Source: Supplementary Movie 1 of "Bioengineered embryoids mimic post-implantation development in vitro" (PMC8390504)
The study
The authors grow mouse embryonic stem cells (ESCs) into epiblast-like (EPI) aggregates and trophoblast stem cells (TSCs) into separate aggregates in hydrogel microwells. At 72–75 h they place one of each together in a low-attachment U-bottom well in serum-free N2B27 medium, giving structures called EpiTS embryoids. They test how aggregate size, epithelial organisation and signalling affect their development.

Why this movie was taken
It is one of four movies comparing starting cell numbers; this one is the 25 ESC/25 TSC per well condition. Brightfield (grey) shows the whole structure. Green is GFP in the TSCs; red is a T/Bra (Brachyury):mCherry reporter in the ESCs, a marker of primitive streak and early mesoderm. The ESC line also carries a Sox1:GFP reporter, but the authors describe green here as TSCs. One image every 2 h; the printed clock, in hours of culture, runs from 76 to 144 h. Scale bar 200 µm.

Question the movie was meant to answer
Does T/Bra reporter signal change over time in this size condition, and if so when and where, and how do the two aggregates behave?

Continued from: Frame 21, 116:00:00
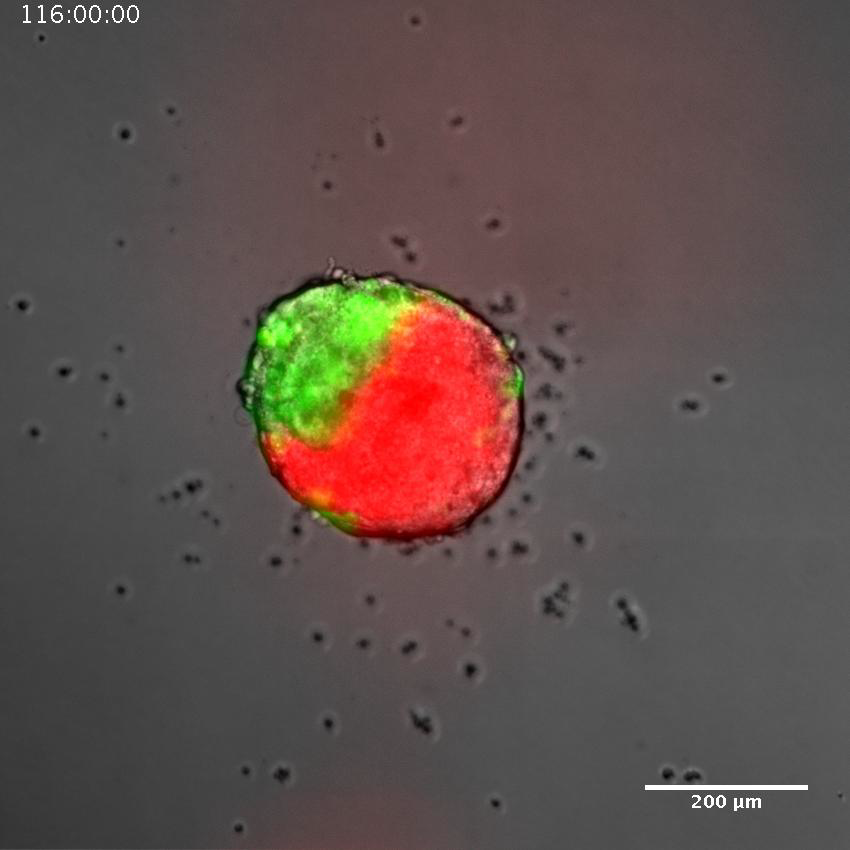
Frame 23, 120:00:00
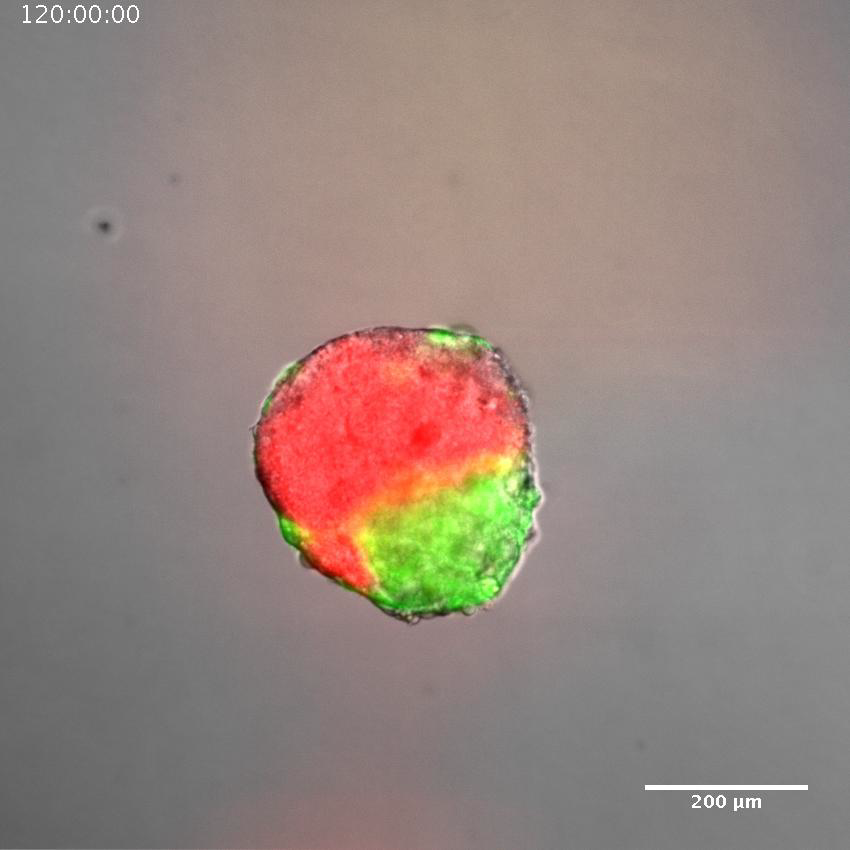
The EPI aggregate is maintaining T/Bra through a second disturbance, and little else changes. The 118 h image almost repeats 116 h, probably because it was taken soon after, so its steadiness says little. By 120 h the embryoid has moved abruptly. The T/Bra-positive tongue beside the TSC lobe and the GFP patches now appear in mirror-image order, so the embryoid probably flipped over. Almost all loose cells vanished and the background brightened too, about 22 h after the last such event, which fits a daily medium change; they may resettle as before.

The flip gives a second viewpoint. The tongue still flanks the TSCs, so it is a real feature of the boundary, not just tilt. The EPI rim farthest from the TSCs is still dim, now as a broader band around the distal GFP patch. That favours a real regional difference, such as lower T/Bra or a reporter-poor surface layer, although thin tissue remains possible. If both flips are read correctly, this band lies on the flank where T/Bra first appeared, and the tongue on the flank that switched on later. The paler reporter partly reflects brighter brightfield, so it does not show falling expression. A mixed-signal fringe lines the interface, probably from oblique overlap, while the tissues remain segregated.

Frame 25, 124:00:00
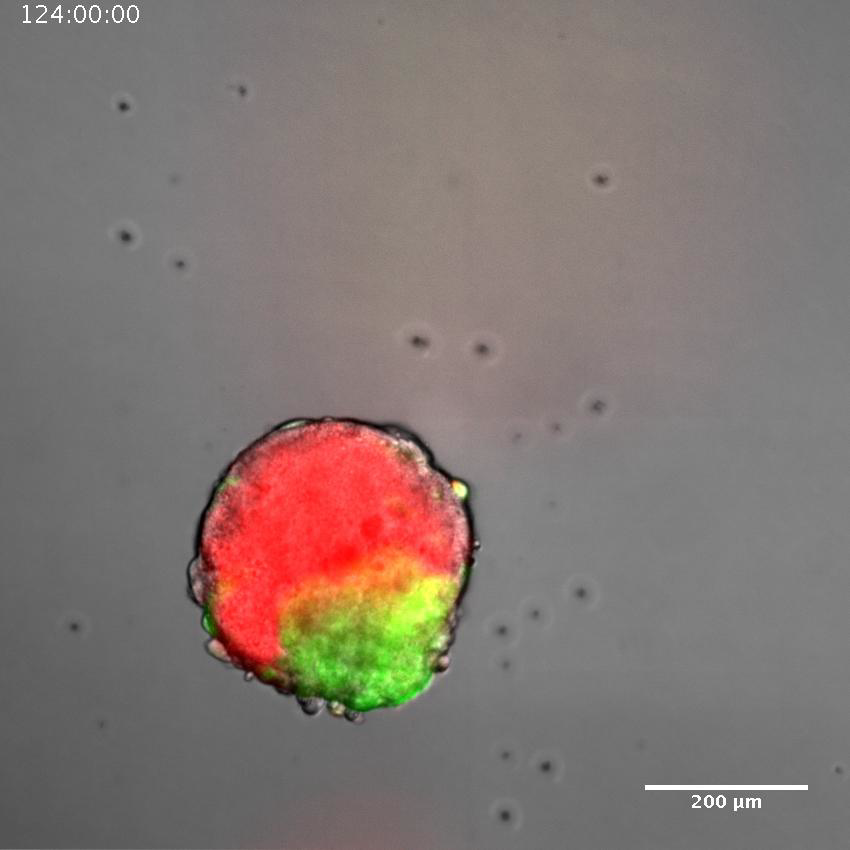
The EPI tissue is wrapping further around the TSCs while holding T/Bra. The flanking tongue broadens, mostly after 122 h, and the embryoid rounds into a nearly smooth body whose outline enlarges by only about 5%. This is what tissue surface tension would do if the EPI cells were spreading over the TSC lobe. However, the mixed-signal fringe also widens into the TSC half and the surface GFP patches shift and thin, so some tilt is likely, and deeper overlap explains the fringe as easily as intermingling does.

T/Bra reporter stays strong in the core. The dim rim has become patchier, narrowing at the distal end while a mottled area appears on the tongue-side flank. The largest T/Bra-poor patch nevertheless keeps its place, on the flank opposite the tongue and about a quarter of the way round from the TSCs, as at 120 and 122 h. A lasting regional difference is therefore likely, with thinner or reporter-poor surface patches added elsewhere.

Rounded cells now bead the surface, especially around the TSC pole, probably extruded or dying. Loose cells reappear from 122 h, through resettling after the disturbance, fresh shedding, or both.

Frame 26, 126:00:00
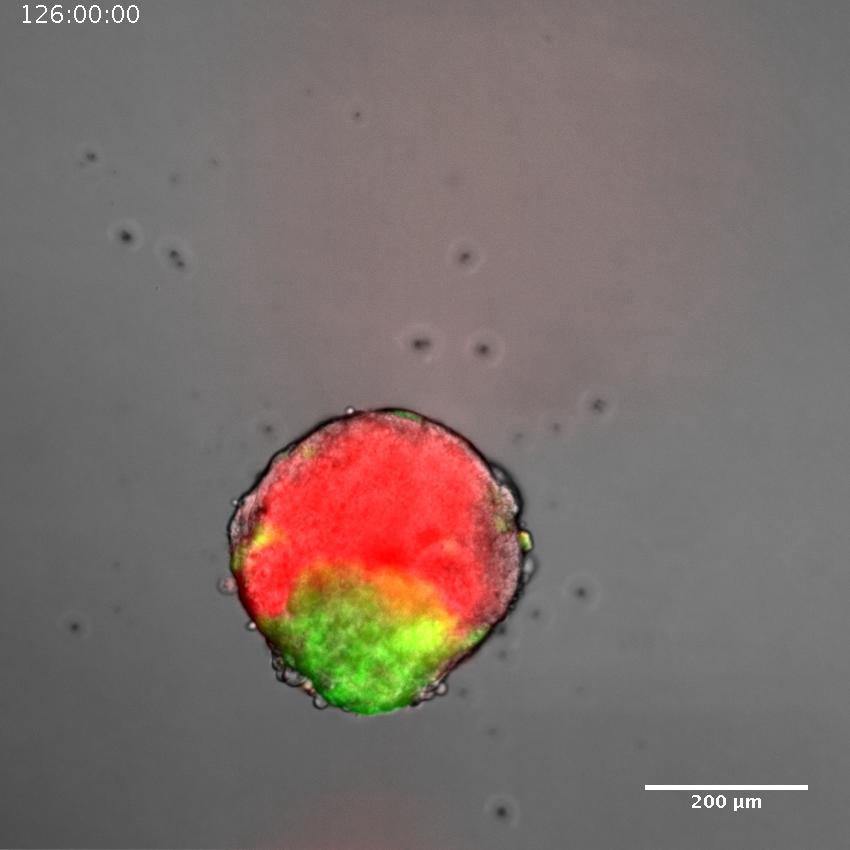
The EPI tissue now flanks the TSC lobe on both sides, holding it in a shallow cup, while T/Bra stays strong in the core. At 124 h, TSCs came close to the outer margin on the side opposite the tongue; now T/Bra-positive tissue runs down beside them there too. The GFP surface patches, tongue and brightest TSC region all shifted together by about 30°, so most of the movement is rotation in the image plane. Some tilt may still contribute to this new flank. EPI spreading driven by tissue surface tension remains a plausible cause, and the lobe is still one coherent mass, with the mixed-signal fringe no wider than before.

The T/Bra-poor rim on that flank has broadened to roughly 50–60 µm and turned with the tissue, while the tongue-side dim patch persists. The rim could contain cells lowering T/Bra, or a reporter-negative or thin outer layer brought into profile; mCherry's stability makes rapid loss over two hours less likely. Just inside the rim, next to the TSCs, a small curved band appears in brightfield, perhaps a fold. Rounded cells still bead the TSC pole, consistent with continuing extrusion or death.

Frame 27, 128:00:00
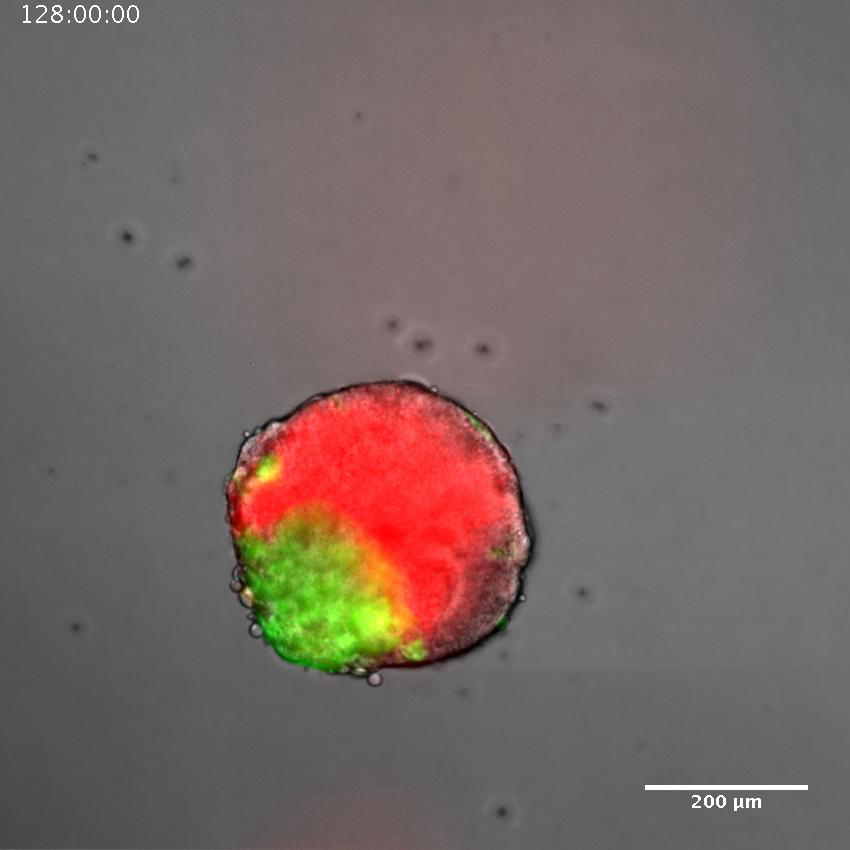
The EPI tissue is keeping strong T/Bra in its core while a T/Bra-poor outer region becomes better defined beside the TSC lobe. The embryoid turned another 30° or so, and this dim rim travelled with the GFP landmarks. It now spans about 60–80 µm and meets the core at a curved edge. That persistence favours a real regional difference: cells that never expressed much T/Bra, cells that have lowered it, or a thin overlying layer. Stable mCherry still makes sudden loss unlikely.

The wrapping is not advancing evenly. Dim tissue flanks the TSCs on the rim side, but the T/Bra-positive tongue opposite is shorter, and the GFP patch there turned only about half as far as the other landmarks. Tilt or tissue deformation could explain this, so my symmetrical cup at 126 h was partly a matter of view. The TSC pole protrudes less from a similarly sized body, consistent with continued rounding, and carries fewer rounded cells. The tissues remain segregated.

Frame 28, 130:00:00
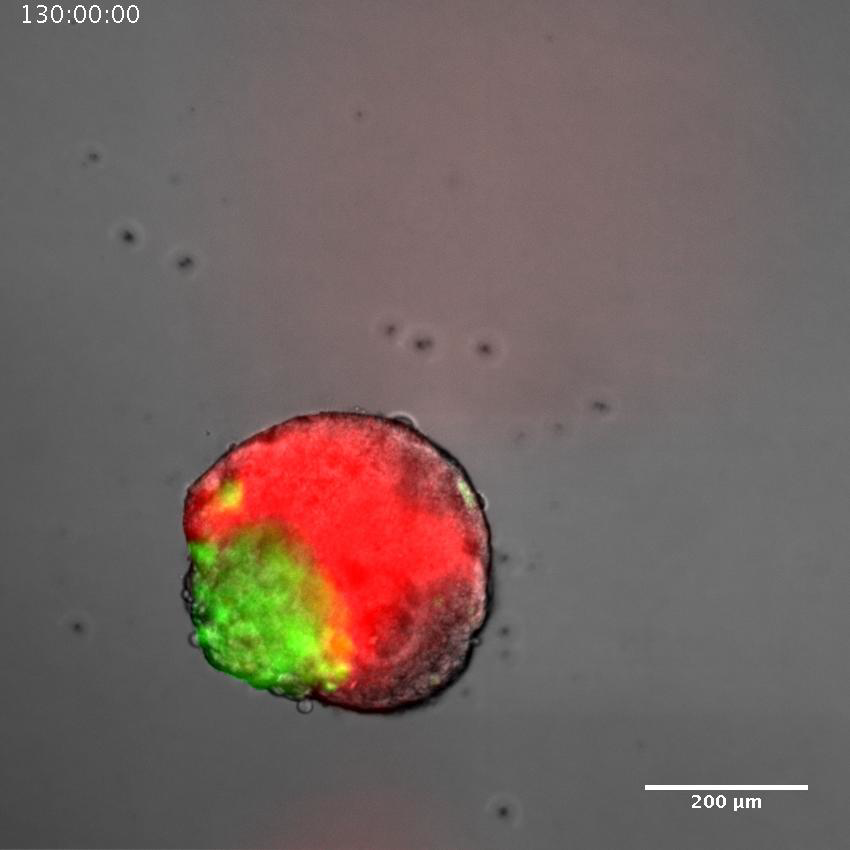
The EPI aggregate is becoming more clearly divided into a strong T/Bra core and a T/Bra-poor outer region. Beside the TSC lobe, reduced signal now reaches about 100 µm in from the nearest margin. It crosses the curved edge seen at 128 h, so a patch that was bright just inside that edge has dimmed. A second dim patch has deepened at the distal rim, with bright tissue still reaching the margin between them.

Two hours is short for losing stable mCherry, and small GFP patches previously at the rim now appear to lie farther inward. Some roll therefore probably exposes more of a T/Bra-poor layer, though gradual loss or cell rearrangement may contribute. The curved edge could bound a rounded compartment or fold; brightfield cannot show whether it encloses a lumen.

The EPI tissue now bulges beyond a shallow notch beside the TSCs instead of covering them further. This weakens the case for steady engulfment, while the TSCs remain a coherent, segregated mass.

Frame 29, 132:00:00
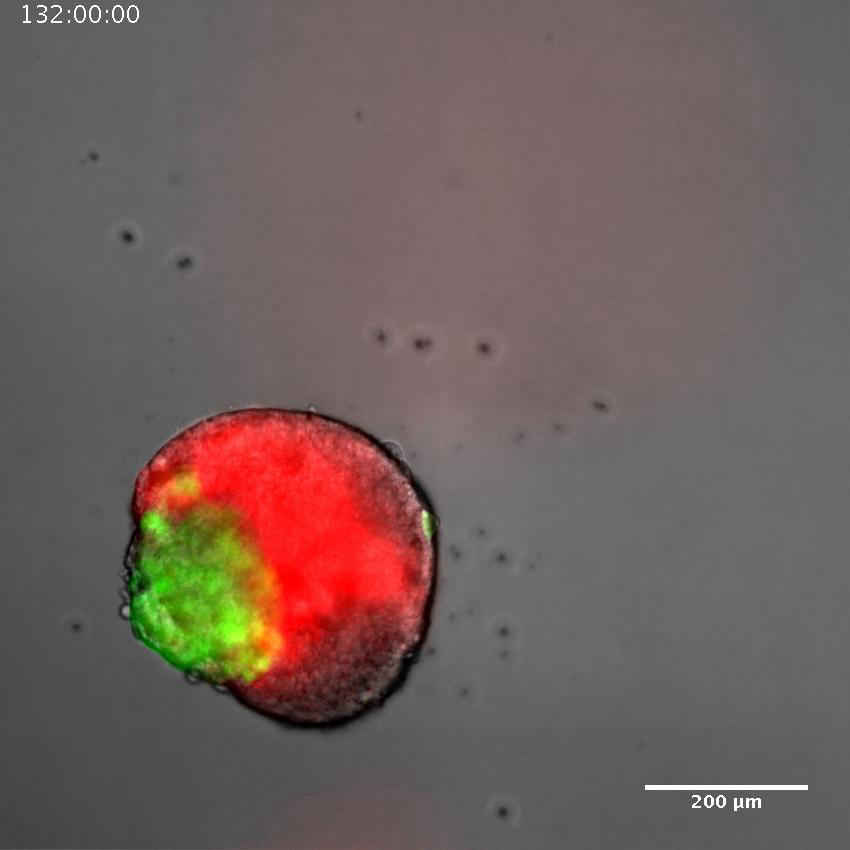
The EPI tissue is forming a more distinct T/Bra-poor lobe beside the TSCs, while the core holds strong reporter. Low signal now extends about 110 µm in from the nearest margin and runs along it almost to the TSC edge, where reporter was brighter at 130 h. This lobe also bulges further past the TSCs, deepening the notch, so engulfment still is not advancing.

The TSC mass, distal GFP patch and dim lobe all turned by roughly 10–20°, so the lobe is a part of the tissue. A change in tilt or focus could still exaggerate its growth. Gradual T/Bra loss, sorting of low-T/Bra cells or local growth are possible; stable mCherry makes a purely transcriptional loss over two hours unlikely. The curved inner edge is no longer distinct, weakening my suggestion of a rounded compartment or fold. TSCs remain segregated.

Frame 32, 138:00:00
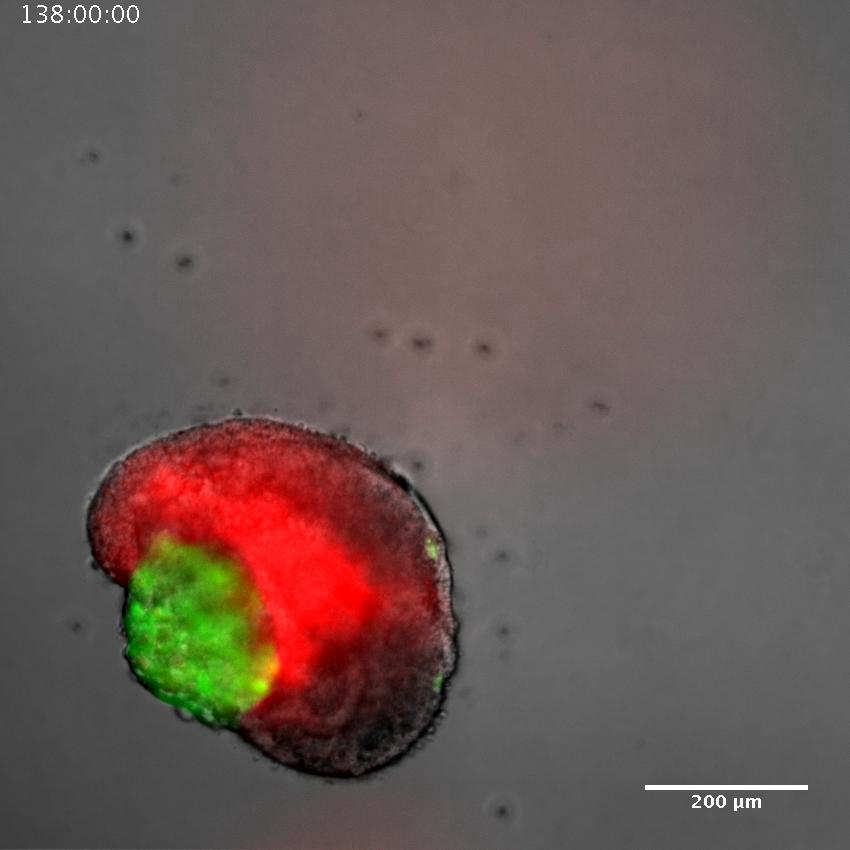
The EPI tissue is now growing or extending past the TSCs while strong T/Bra reporter contracts to a crescent against them. The T/Bra-poor lobe enlarges by 134 h, as the embryoid turns nearly 40°, and keeps enlarging when it turns back by 136 h. By then the opposite flank juts past the TSCs and forms a new notch, and by 138 h the body is clearly elongated, roughly 510 µm long. The EPI outline gains about a quarter in area, twice the proportional change in the TSC mass, so EPI growth or rearrangement now outweighs surface-tension rounding.

T/Bra also dims around the whole distal margin, mostly after 134 h. That makes roll alone a weaker explanation than before. Reporter summed over the EPI tissue hardly changes as that tissue enlarges, which fits stable mCherry diluted by growth in cells that have lowered T/Bra, although saturation hides some loss. At equal distance from the margin the lobe is no more transparent than the opposite flank, yet holds far less reporter, so thin tissue alone does not explain it. The lobe lies on the flank where T/Bra appeared early. TSC signals may sustain T/Bra even though they did not clearly pattern its onset, but thicker tissue near the interface could also brighten the crescent.

Faint curved bands inside the dim lobe revive the fold or compartment idea I downplayed at 132 h; a lumen remains unproven.

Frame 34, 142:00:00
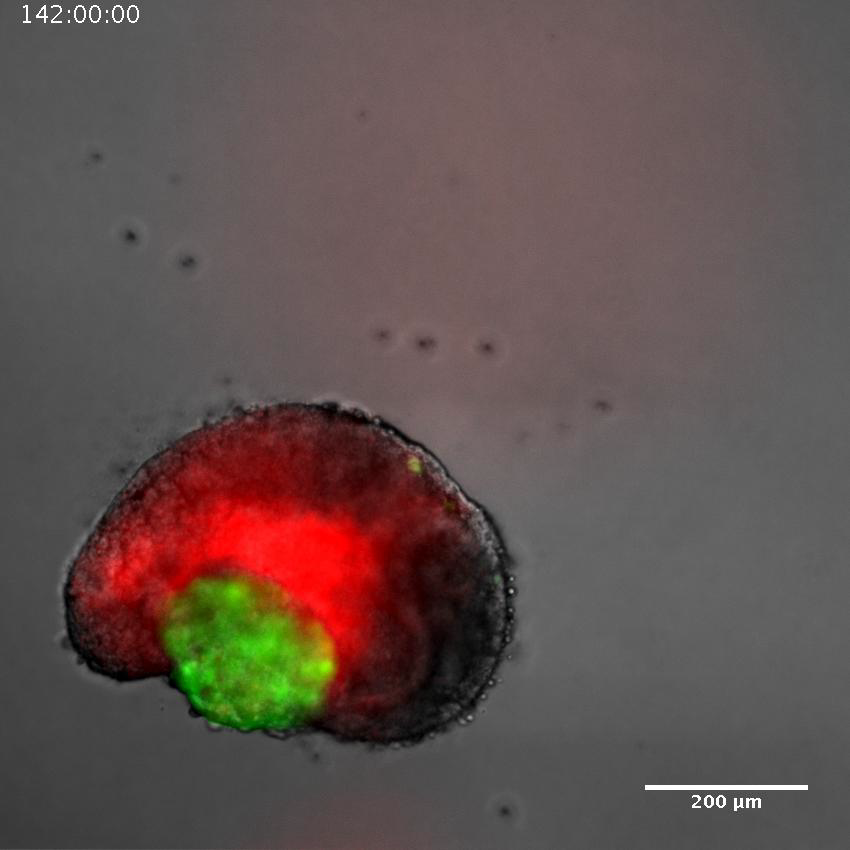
The EPI tissue keeps extending past the TSCs, and T/Bra is becoming more concentrated beside them. The 140 h image almost repeats 138 h, probably taken soon after it; by 142 h the embryoid has turned about 40°, its GFP surface patches keeping their order, so it did not flip. Nearly all settled loose cells stayed in place and the background did not brighten, unlike at 98 and 120 h, so the embryoid turned without a medium change. The EPI outline gains about twice as much area as in earlier two-hour steps, probably because more than two hours of growth passed, although the new view may add to it.

The body now spans about 560 µm. The T/Bra-expressing flank juts further beyond the TSCs, deepening its notch, while TSC size barely changes; EPI growth or convergent rearrangement could drive this. Reporter stays strongest against the TSCs, with a weaker patch in the extending flank, but dims further distally. TSC support of T/Bra remains possible, as does greater thickness there.

Curved bands inside the T/Bra-poor lobe are clearer, strengthening the case for a fold or layer. The lobe lacks broad GFP, so there is no sign of widespread Sox1-positive neural fate.

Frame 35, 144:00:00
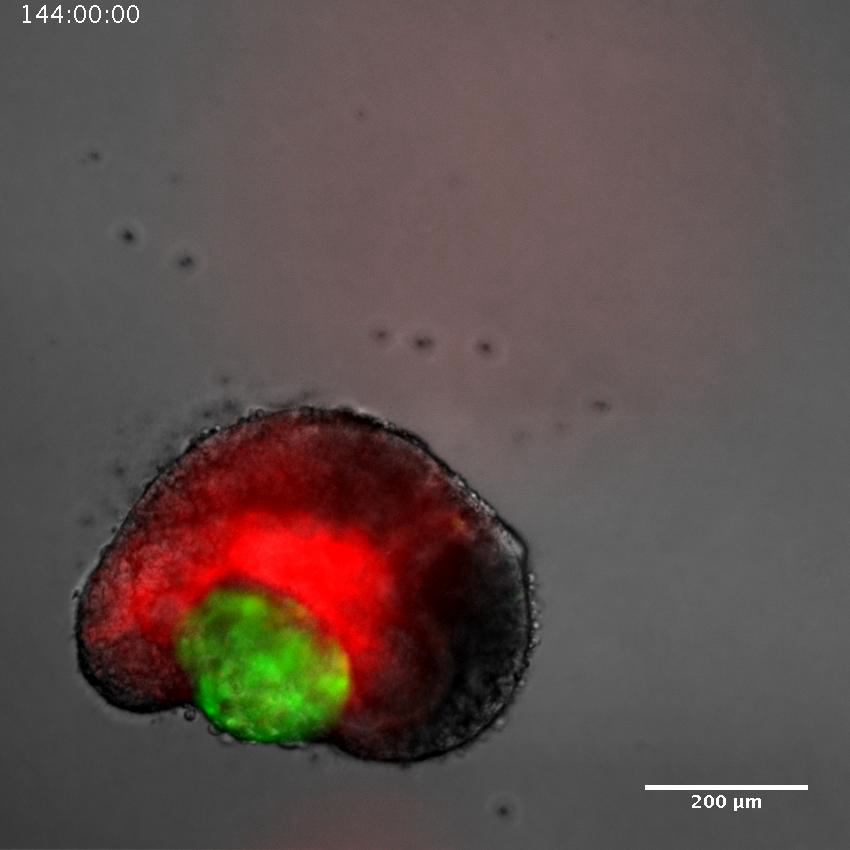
The EPI tissue ends the movie still enlarging, with T/Bra polarised again but no longer toward the flank where it began. The body lengthens slightly, to about 570 µm, while the EPI outline gains roughly 8% in area and the TSC lobe keeps its size, so EPI growth or rearrangement continues, although a slight change of view could contribute.

The embryoid mostly just drifted, yet the T/Bra-poor lobe darkens further inward and its margin becomes angular. The rounded tip of the opposite flank is also dim, while saturated reporter still fills the crescent against the TSCs. T/Bra therefore began on one flank, spread throughout, then became restricted near the TSCs. Followed through both flips, the lobe now nearly without reporter occupies the early flank, while the late-responding flank keeps more. Cells that switched on first may thus have switched off first, with mCherry diluted by growth, though cell movement could also carry T/Bra-expressing cells away. The lobe is no more transparent than the opposite flank, so thickness is a weak explanation for it, but remains possible for the crescent. TSC support is untested here.

The brighter distal GFP patch is no longer visible, whether shed, rolled out of focus or dimmed. The fainter neighbour remains. TSCs never visibly intermingled with the EPI cells.

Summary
ESC-derived EPI cells and TSCs join by adhesion, then EPI cells activate a primitive-streak/mesoderm programme. In the embryo, BMP, Wnt and Nodal signalling drive this step; none was measured here. The aggregates touched at 76 h, built a broad interface by 84 h and stayed segregated throughout, with only a fringe of probable overlap in depth. T/Bra reporter rose faintly from about 84 h and was distinct by 88 h on one EPI flank, away from most of the TSC face. It spread across the EPI tissue by 106–112 h, possibly by relay between EPI cells, while the pair rounded into one body (116 h). From about 126–130 h a T/Bra-poor region became clear, apparently on the flank where T/Bra began. After 134 h EPI tissue extended past the TSCs, reaching about 570 µm, and strong reporter contracted to a crescent against them by 144 h. Stable mCherry, changing thickness and repeated turning or flipping make late losses harder to read than onset. The images at 96, 118 and 140 h almost repeat those before them, so rates around those times are unreliable.

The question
Yes, T/Bra reporter changes over time, and the movie answers clearly for onset and spread. It is absent at 76–80 h, one-sided at 88–100 h (see 98 h) and nearly EPI-wide at 106–116 h. Later restriction is only partly answered: 130 h shows T/Bra-poor regions and 144 h a crescent beside the TSCs, but reporter stability, saturation and tissue thickness prevent equating signal with current expression. The aggregates adhere, round up together and remain segregated; EPI tissue then extends while the TSC lobe barely grows. In the companion movies, one embryoid each, 25 ESC/100 TSC turns on T/Bra at about 98–100 h and spreads it through most of the EPI tissue, whereas both 100-ESC conditions show a strong domain only by about 118–120 h and keep it on one side, in roughly a quarter of the EPI area. Smaller EPI aggregates may therefore respond earlier and more widely, but single embryoids cannot show how typical this is, or whether TSCs cause it.

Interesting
T/Bra begins mostly away from the TSC face but persists beside it, and the early flank seems to lose it most. Onset and maintenance may therefore depend on different signals, or early cells may simply progress first. Gastruloids polarise T/Bra without extraembryonic tissue (PMC5702072), so TSCs need not trigger onset. I am confident of the reporter sequence, less so of matching flanks through two flips, and not of the cause. Test with EPI-only aggregates, TSC removal after onset, and a destabilised T reporter.

EPI tissue enlarges to roughly four times its initial projected area, while the TSC lobe stays about 200 µm wide. Mouse TSCs slow their division and differentiate without FGF4 and heparin (PMC2744875), so the N2B27 medium may limit them. I am confident of the imbalance, but flattening and partial burial affect areas. Test with light-sheet volumes, EdU, CDX2/EOMES staining and added FGF4 with heparin.

The T/Bra-poor lobe contains curved bands, first seen at its inner edge at 126–130 h and again from 136 h. Its cells probably left a T/Bra-positive state, and may be forming a fold or epithelial layer. Summed reporter stays almost level from 130 to 140 h while the EPI outline grows by over a third, as diluted mCherry would. I am moderately confident of the lobe, but not of its structure or fate. Test with lineage tracing from T, and sections stained for laminin, ZO-1, TBX6, FOXC1, SOX2 and SOX17.

